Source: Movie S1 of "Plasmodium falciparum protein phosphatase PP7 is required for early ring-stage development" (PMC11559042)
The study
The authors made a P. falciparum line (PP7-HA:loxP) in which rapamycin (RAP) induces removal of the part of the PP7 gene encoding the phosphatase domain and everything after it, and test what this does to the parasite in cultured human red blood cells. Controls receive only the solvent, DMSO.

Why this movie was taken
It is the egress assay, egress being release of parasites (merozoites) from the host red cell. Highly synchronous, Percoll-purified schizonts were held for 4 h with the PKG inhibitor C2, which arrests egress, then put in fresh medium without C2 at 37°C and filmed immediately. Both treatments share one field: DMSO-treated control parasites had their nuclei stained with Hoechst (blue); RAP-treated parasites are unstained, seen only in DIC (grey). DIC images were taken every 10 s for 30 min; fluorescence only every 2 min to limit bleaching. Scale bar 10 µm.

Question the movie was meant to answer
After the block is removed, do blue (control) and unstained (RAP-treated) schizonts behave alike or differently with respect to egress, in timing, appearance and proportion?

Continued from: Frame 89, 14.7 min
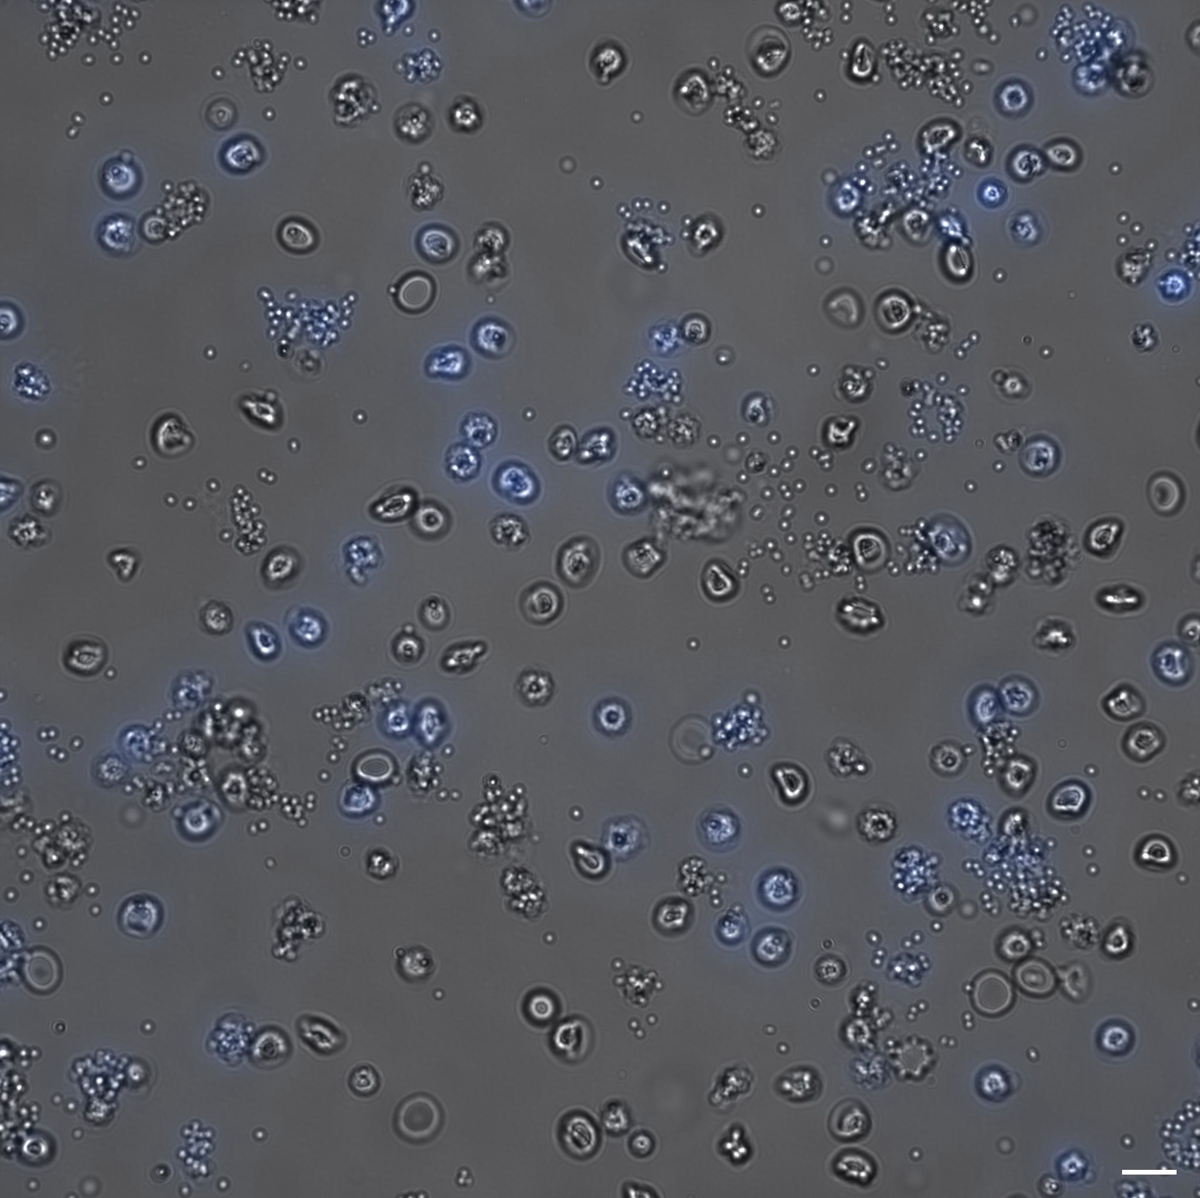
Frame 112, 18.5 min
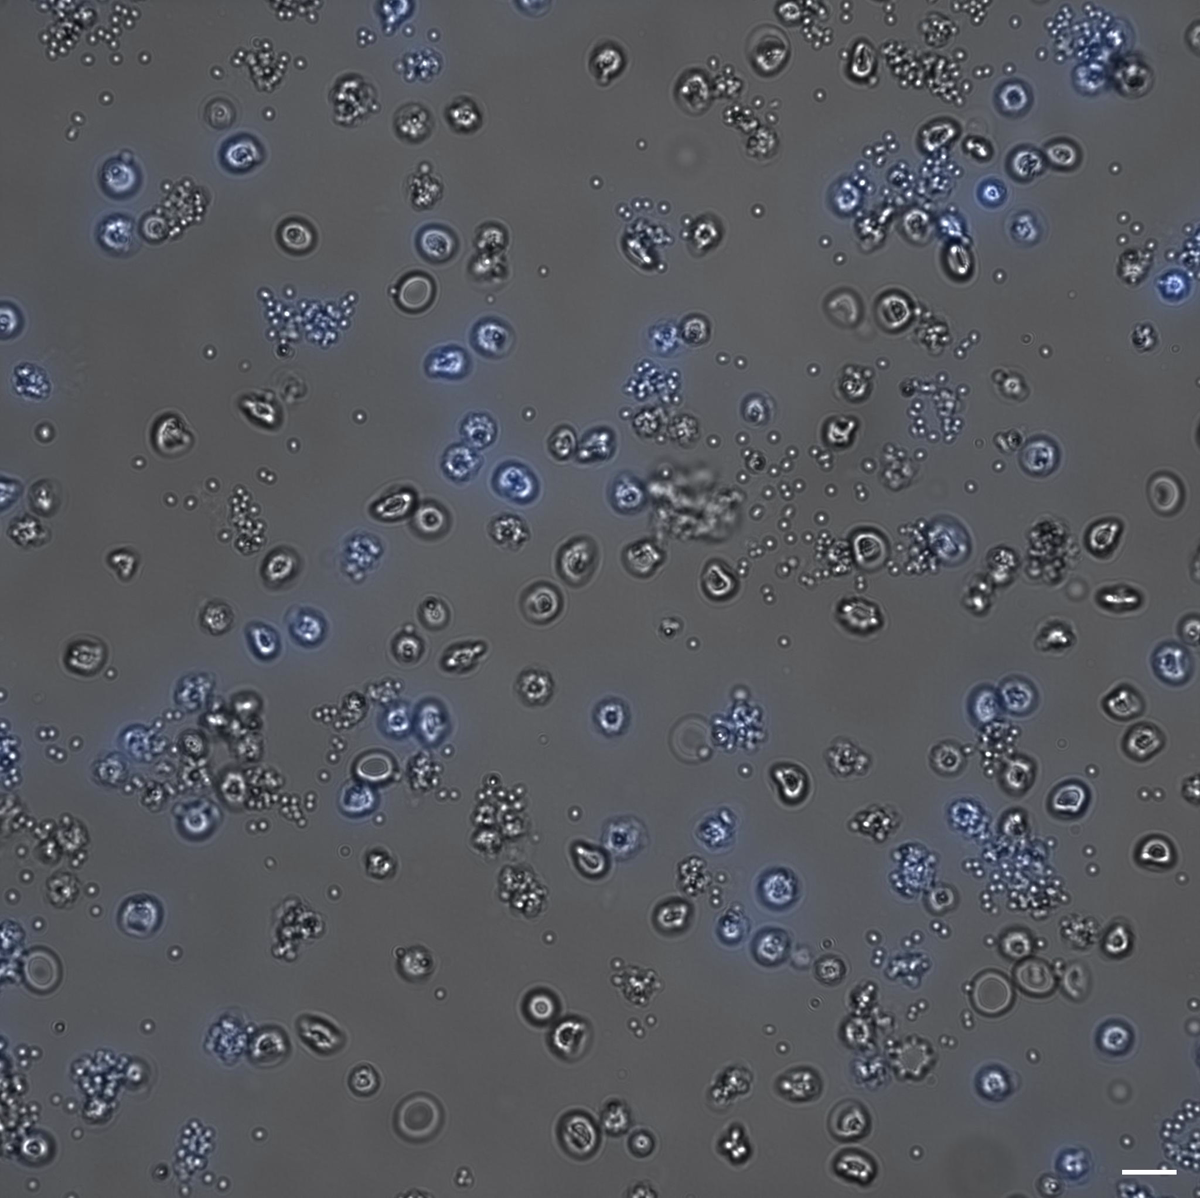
Egress has slowed to isolated events, and the two clear new ruptures come one from each line. The granular RAP-treated cell left of the lower-right stained group, flagged earlier as close to opening, stays round until about 15.3 min and is a flattened cluster of merozoites by 16.0 min. The Hoechst-stained control in the lower mid-field keeps a granular interior inside a thin rim until about 17.2 min, then loses the rim and becomes a compact, knobbly cluster by 17.8 min. Both show a granular state followed by sudden boundary loss, consistent with the same final membrane-rupture step operating with or without the PP7 phosphatase domain. Neither disperses far, so clumping still does not separate the lines.

The large mixed group at left rearranges as its raised members settle, with no clear burst. Most remaining enclosed cells of both kinds are unchanged, probably because they are immature or unresponsive. A late control rupture also weakens the idea that late egress is peculiar to RAP-treated parasites.

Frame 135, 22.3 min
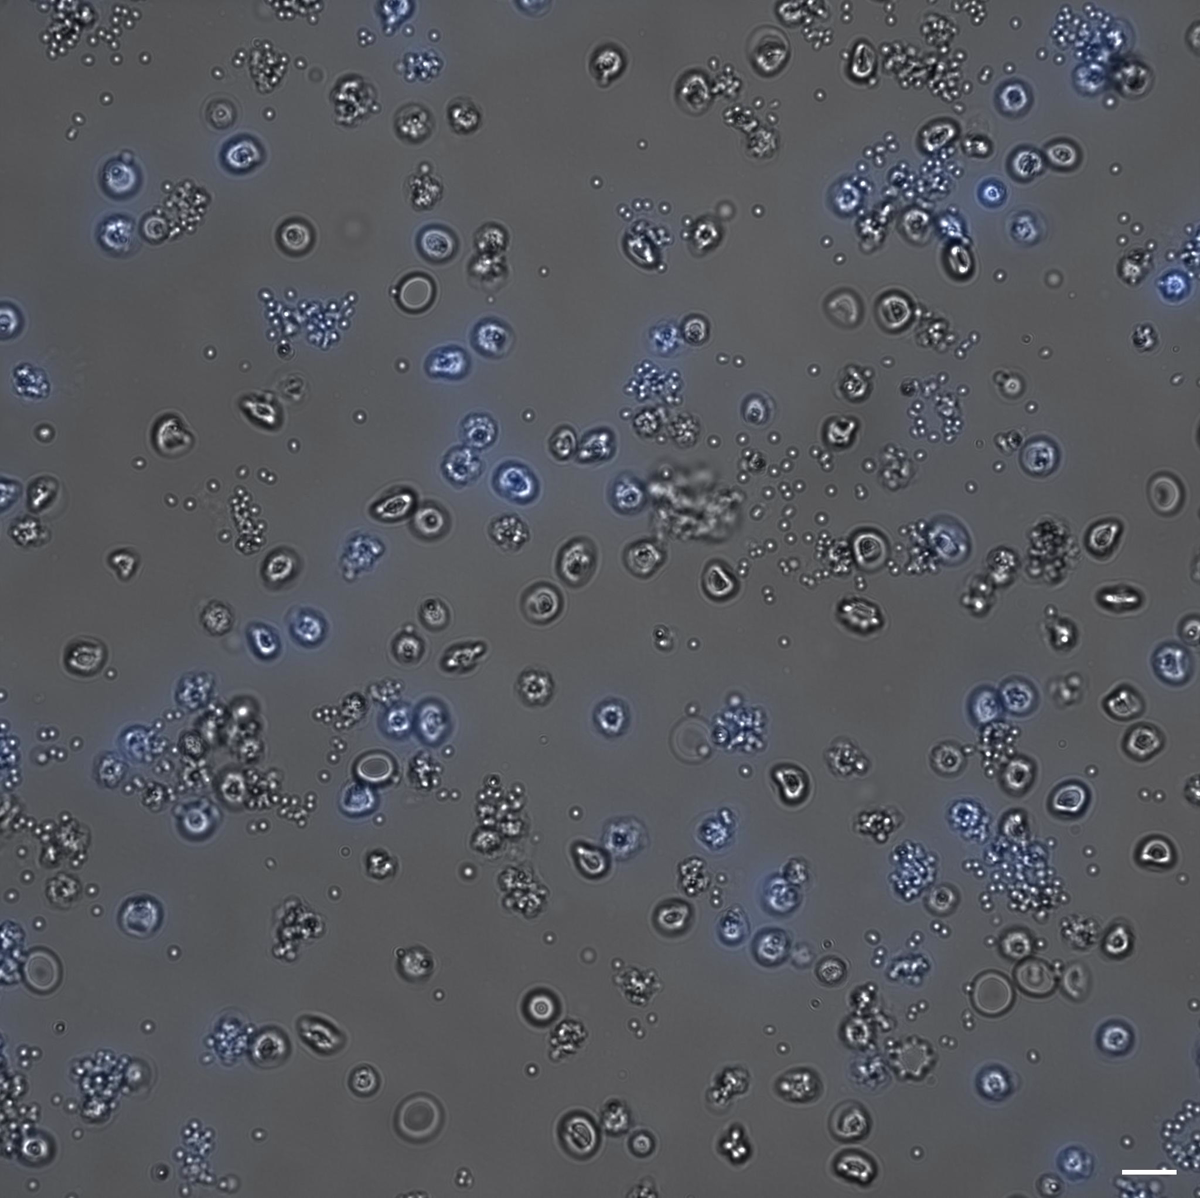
Egress is now close to exhausted, with one late event in each line. The angular, unstained schizont in the lower mid-field rounds up at 19.0 min, loses its rim to become a knobbly merozoite cluster by about 19.3 min, and sheds a few merozoites between 20.3 and 20.7 min. The smooth round cell touching it holds no pigment, so it is probably an uninfected red cell and says nothing about egress. Parasites lacking the PP7 phosphatase domain can therefore still open late, after the same brief rounding, probably because individual cells mature or recover PKG signalling at different rates.

One control in the lower mid-field is intact at 21.8 min. At 22.0 min a small granular body appears at its rim, and by 22.3 min that body has grown while staying attached to the cell. Because it enlarges from the rim instead of drifting in, parasites are probably being squeezed out through a small opening. The body lacks Hoechst signal so far, but the stain image predates it.

The granular body arriving below an unstained cell at right drifts in and settles, so it is not egress. Most other enclosed cells of both kinds persist unchanged.

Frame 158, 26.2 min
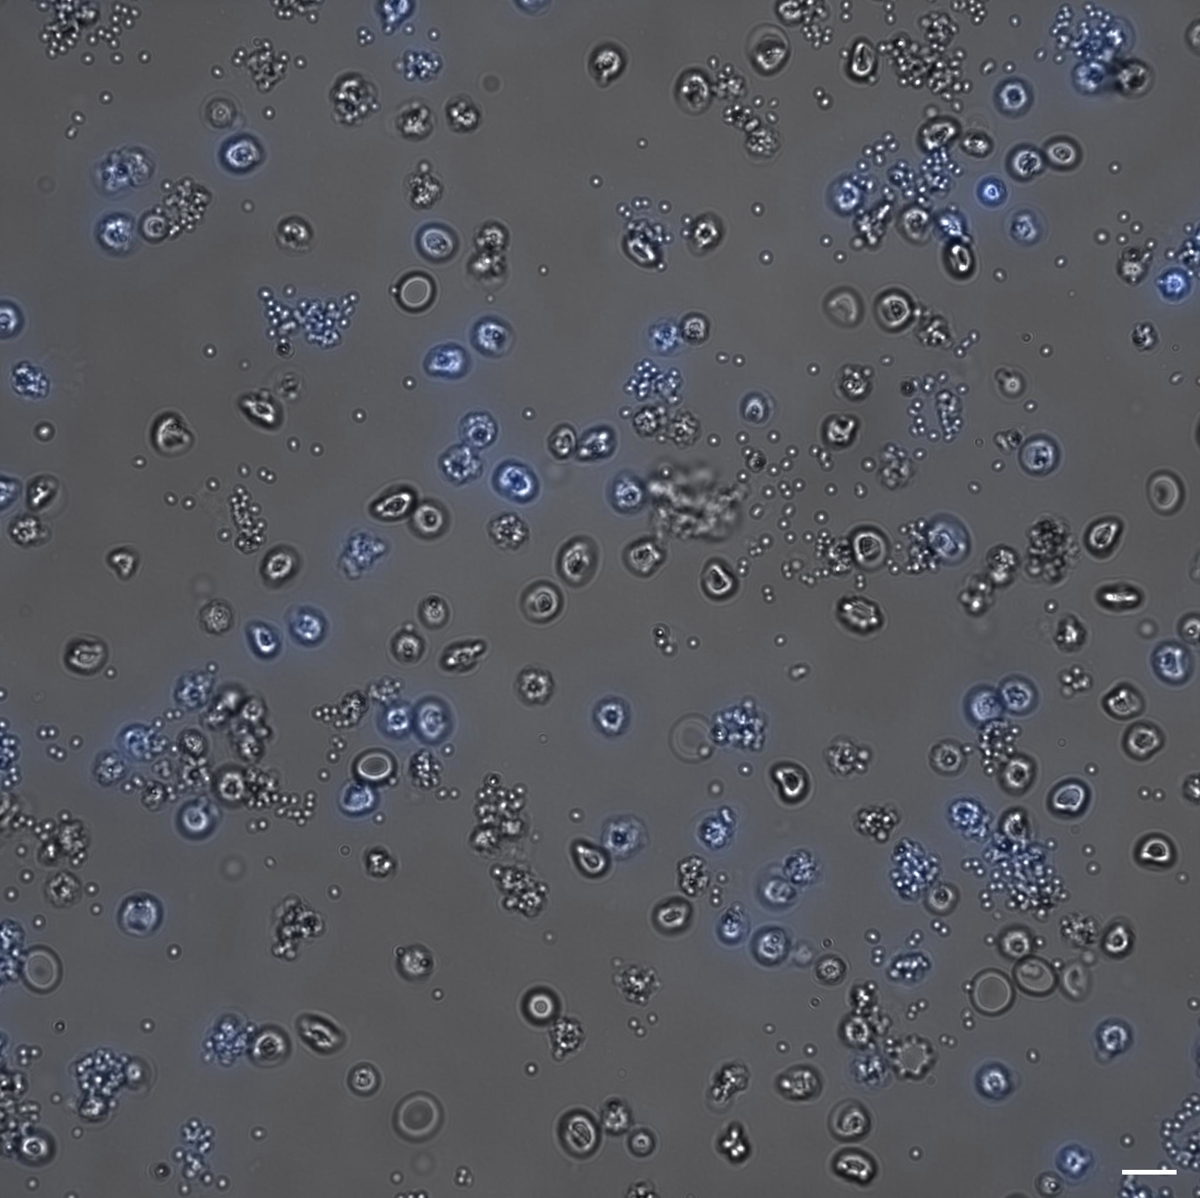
Egress has dwindled to a few stragglers, most clearly in controls. The Hoechst-stained schizont at upper left, round with a small protrusion at 23.2 min, loses its outline at 23.3 min and becomes a lobed, rimless cluster within about 20 s, while the control below it stays enclosed. Controls can therefore also open very late, so late egress does not mark loss of the PP7 phosphatase domain. The control near the lower-right corner keeps its round outline until about 25.5 min, then looks smaller and irregular with a small protrusion, perhaps beginning to rupture.

The body growing from the lower mid-field control is Hoechst-positive from 22.5 min, so it is control material. By 22.8 min it is about as large as a schizont while the cell it came from is paler and smaller. This is best read as one control extruding its merozoites as a clump over roughly a minute, far slower than the abrupt bursts; two overlapping cells are less likely.

Among RAP-treated parasites, one near the upper left loses its bright rim at about 22.8 min and becomes granular, and a second near the top becomes knobbly between about 23.5 and 25 min; neither sheds merozoites. Small clusters in the left mixed group are settling. Many cells of both kinds remain enclosed, probably immature or unresponsive.

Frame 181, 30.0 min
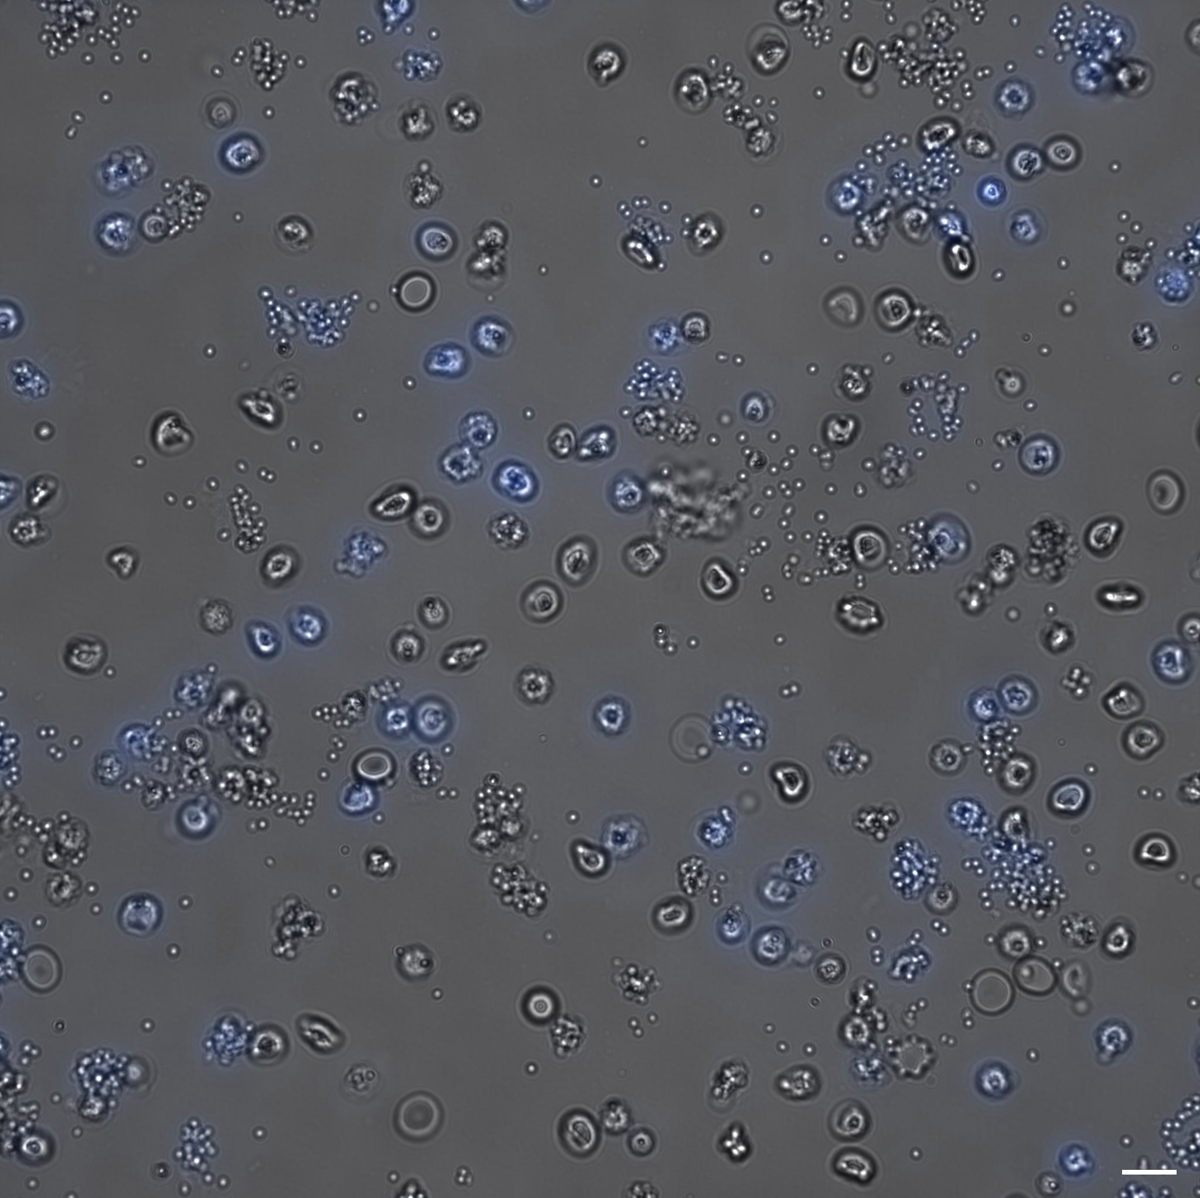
Egress ends as a trickle, with both lines still contributing. At about 26.8 min the control near the right edge turns from a compact, bright body into a broader rosette of distinct merozoites that stay together, and the small RAP-treated cell at lower left loses its dark rim, leaving a faint granular cluster that probably represents host-cell rupture. A rimmed unstained cell in the left mixed group becomes knobbly between about 28.5 and 29.2 min, probably opening in place. One control of the stained pair at lower right shrinks at about 29 min without shedding merozoites. The granular RAP-treated cell at upper left, flagged as near rupture, still sheds nothing.

Over 30 min, the lines overlap in timing and appearance, with ruptures from about 4.2 min in controls and 5.2–5.7 min in RAP-treated parasites, then late events in both. Parasites lacking the PP7 phosphatase domain can therefore probably complete the PKG-to-protease programme, assuming excision. Many angular RAP-treated cells and several controls remain enclosed; roughly a third of each line appears to have opened. The movie shows release, not whether the merozoites can invade.

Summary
Mature schizonts hold their merozoites inside a vacuole within the host red cell. From other work, egress follows cGMP–PKG signalling, calcium release and SUB1 discharge, after which the vacuole rounds up and ruptures and the host membrane then fails (PMC11731718). C2 holds PKG off, and washout lets the cascade restart.

For about 4 min, no enclosed schizont of either line ruptured, and the main change was infected cells settling onto the glass. The first clear ruptures were Hoechst-stained controls at about 4.2 min; RAP-treated parasites lost their rims from about 5.2 min and scattered merozoites by 5.7 min. Bursts were most frequent from then until about 9 min, slowed after 13 min, and ended as stragglers from both lines after 22 min. Many cells rounded up and showed distinct merozoites, then opened 10–20 s later. A few failed differently: one late control extruded its merozoites as a clump over about a minute, and a few cells paled without releasing separate merozoites. Many schizonts of both kinds were still enclosed at 30 min, probably because they were immature or unresponsive. Hoechst was refreshed about every 50 s, but 181 frames at 10 s make the stated 30 min, so the time labels are probably sound.

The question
The two populations behave alike. In timing, the first RAP-treated events came 1–1.5 min after the first controls, but about half of all openings in each line had occurred by 7.3 min, so there is no sign of a general delay. In appearance, both lines round up, open abruptly and leave either scattered or clumped merozoites. In proportion, a count by eye gives roughly a third of each line, with some uncertainty over edge cells, clusters and ghosts; the published count supplied with the movie is 23 of 63 controls (36.5%) and 33 of 92 RAP-treated (35.8%). The PP7 phosphatase domain is therefore not needed for egress under these conditions, assuming it was excised. The shared start after C2 could hide a defect earlier in the pathway, and neither invasion nor merozoite fitness was tested.

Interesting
1. Schizonts ruptured without triggering their neighbours. At 18.5 min a control touching the merozoites of a burst unstained cell is still enclosed, and remains so at 30.0 min. This suggests that each cell sets its own timing. Confidence is fairly high; test whether burst times correlate with distance, and add a calcium reporter.

2. Many released merozoites stayed put. Clusters present at 18.5 min are nearly unchanged at 30.0 min, some tight and some spread, and one right-hand control left a ring. Tight clumps could reflect incomplete membrane breakdown, and the ring forceful ejection; adhesion to glass could explain both. Confidence is moderate for the pattern and low for the cause; label vacuole and host membranes, and repeat under gentle flow.

3. Angular host cells rounded up 10–20 s before they opened, as in the RAP-treated schizont beside the large granular cluster at 6.0 min, and many angular unstained cells that never rounded never opened. Rounding probably marks vacuole rupture or loss of host skeletal support, the point of commitment to release. Confidence is high for the sequence and low for the cause; image vacuole and host membrane markers at 1 s intervals, and swap the dye between treatments to separate stain from genotype in the shape difference.

